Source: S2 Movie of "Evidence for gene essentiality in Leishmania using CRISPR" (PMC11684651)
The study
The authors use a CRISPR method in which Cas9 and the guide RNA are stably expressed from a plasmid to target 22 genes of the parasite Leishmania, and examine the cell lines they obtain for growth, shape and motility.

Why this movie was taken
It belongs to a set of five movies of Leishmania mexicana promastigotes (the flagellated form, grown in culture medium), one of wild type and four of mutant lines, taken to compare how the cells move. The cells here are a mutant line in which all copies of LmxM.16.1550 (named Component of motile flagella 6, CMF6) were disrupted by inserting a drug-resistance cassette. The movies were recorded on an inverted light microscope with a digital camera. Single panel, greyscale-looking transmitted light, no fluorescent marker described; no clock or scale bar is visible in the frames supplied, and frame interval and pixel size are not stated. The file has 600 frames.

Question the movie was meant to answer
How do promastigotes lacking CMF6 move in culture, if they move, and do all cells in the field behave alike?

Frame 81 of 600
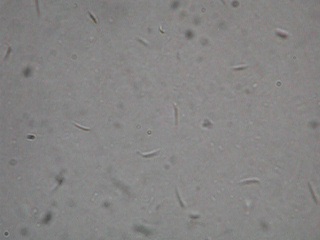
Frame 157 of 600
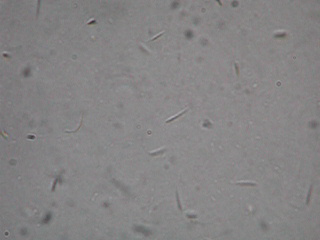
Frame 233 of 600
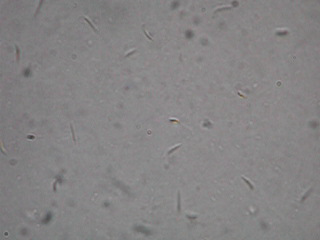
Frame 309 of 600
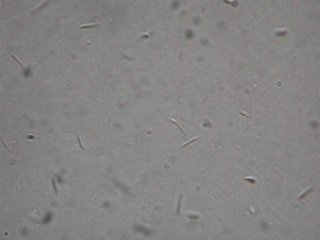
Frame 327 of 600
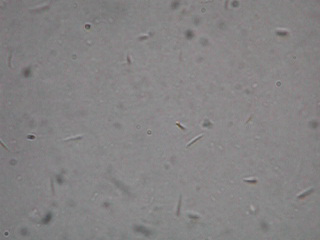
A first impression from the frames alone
The central cell's flagellum lies at a large angle to the body when the body points at the viewer, but is nearly in line at other times. Seen: at frame 18 a thin filament leaves the central cell almost in line with its body. At frames 137 and 233 the body is foreshortened and a thin straight filament runs out sideways. At frame 462 a curved filament leaves sideways, and at frame 547 a curved body ends in a straight filament at a clear angle. Geometry: a collinear flagellum would be hidden behind an end-on body, so a sideways filament needs a real bend near the pocket, whatever the view. The notes stressed this kink only for the top-centre cell. Inference: an L-shaped body and flagellum would push off axis and could explain turning without headway. If the angle really changes, the flagellum is bending actively and is not frozen. That could mean these mutants are confined to the asymmetric cell-turning beat, or to a slow basal bend without a travelling wave.

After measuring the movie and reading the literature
Turning parasite's flagellum bends mostly one way
In one Leishmania cell lacking the protein CMF6 that turns on the spot, the flagellum lies on the side the cell is turning towards in 64 of 67 measured frames; the bend is real, but much of the apparent change in its angle can come from the cell tumbling in three dimensions, and no wild-type cell could be measured for comparison.

Three tests this finding needs are missing: the same measurement in wild type, where flagella could rarely be traced, a measured second mutant cell, and recording fast enough to see the wave. What follows concerns one cell.

Leishmania promastigotes swim forward with a symmetric wave running from tip to base, and turn with an asymmetric wave from base to tip that has a built-in curve. The source paper reports that about half of CMF6 mutants turn in circles with flagella of normal length, and that very few cross a tube. How the flagellum is held is not described in the passages read.

The first reader proposed that the central cell's flagellum stands at a large angle when the body points at the viewer and is nearly in line otherwise. The bend is real: with the body end-on (frame 434) a filament of about 26 pixels stands out sideways, and in frames 458-464 it leaves the anterior end at 101-124 degrees. The division by view is only a tendency. Nine of 12 foreshortened frames exceed 60 degrees, but so do 12 of 39 frames with a long body, and two of the reader's 'sideways' frames, 137 and 233, measure 19 and 33 degrees. Tilting the body also enlarges the projected angle.

In 64 of 67 hand-traced frames the flagellum lies clockwise of the body, the overall sense of turning, despite brief backward swings of up to about 26 degrees. The frames are selected and not independent. Two of four mutant cells inspected bend to both sides, so this cannot be extended to the line.

Is the flagellum frozen? A single rigid shape fits with an error of 2.66 pixels against about 1.25 for simulated rigid cells, and straight, wavy and hooked forms all occur. Yet with generous lengths only seven of 2,211 frame pairs exclude a rigid shape, none within six frames. Shape change over the movie is likely; change within a single turn is not proven.

That the bend drives the turning is inference from one matching direction. Confinement to the turning beat, or to a slow basal bend, is untested: the frame interval is unknown, and such a camera is probably too slow for 5-25 Hz waves.

One-sided bending is known in normal turning and in paralysed mutants, and uncoordinated mutants are a known class. What remains new is one CMF6-mutant cell behaving this way: a modest new case of a known kind, worth a high-speed recording with wild-type and add-back cells.

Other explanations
1) Rigid bent shape turning in 3D. For: generous-length test excludes only 7 of 2,211 pairs, none within 6 frames; a fixed bend in the turning plane would always project to one side. Against: RMS 2.66 v ~1.25 px; straight, wavy and hooked forms. ~0.15.
2) Slow basal bend without travelling wave. For: sharp filaments, one-sided offset. Against: multiple inflections in 176, 263, 586. Wave direction unreadable. ~0.25.
3) Asymmetric base-to-tip beat, as in wild type. For: one-sided and known to rotate the cell. Against: unresolved in time, no control. ~0.4.
4) Symmetric beat on a curved flagellum. For: waviness plus offset. Against: nothing decisive. ~0.2.
(1-4 compete.) Separately:
5) Filament not joined, or compression artefact: it moves with the anterior end through successive turns. <0.03.
6) Posterior end tethered: both ends circle, posterior SD ~11 px, base ~5-7 px; the smaller base motion would even allow pivoting nearer the anterior end. ~0.05.

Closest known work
Nearest: PMC7595685 (opened, passages): the asymmetric base-to-tip beat (~5 Hz) rotates the cell, has fixed polarisation and a static curvature; paralysed mutants with static bends also bend to a fixed side. Same: one-sided bend, rotation. Differs: not CMF6; 400 Hz imaging and labels. Left as new: only that one CMF6-mutant cell holds its flagellum this way.
PMC6615630 (opened, passages): L. mexicana mutant screen with uncoordinated swimmers and curled flagella; dDC2 mutant can do a ciliary but no flagellar beat. CMF6 was among genes whose loss was not confirmed.
PMC11971395 and PMC12637542 (opened, passages): beat types in other L. mexicana mutants; CMF6 not in returned passages.
PMC5110981 (abstract only): cAMP switches the wave to the ciliary form.
Six searches returned no CMF6-mutant waveform study.

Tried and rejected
Automatic tracking and ridge detection: overlays showed halo detection, missed flagella and a switch to the neighbouring cell. A strict rule linking angle to view: rejected. 'Same side in all mutant cells': rejected, 2 of 4 cells inspected show both sides. Same measurement in controls: flagella not traceable by eye in frames inspected. Not attempted: counting turning cells per movie, blinded re-tracing.

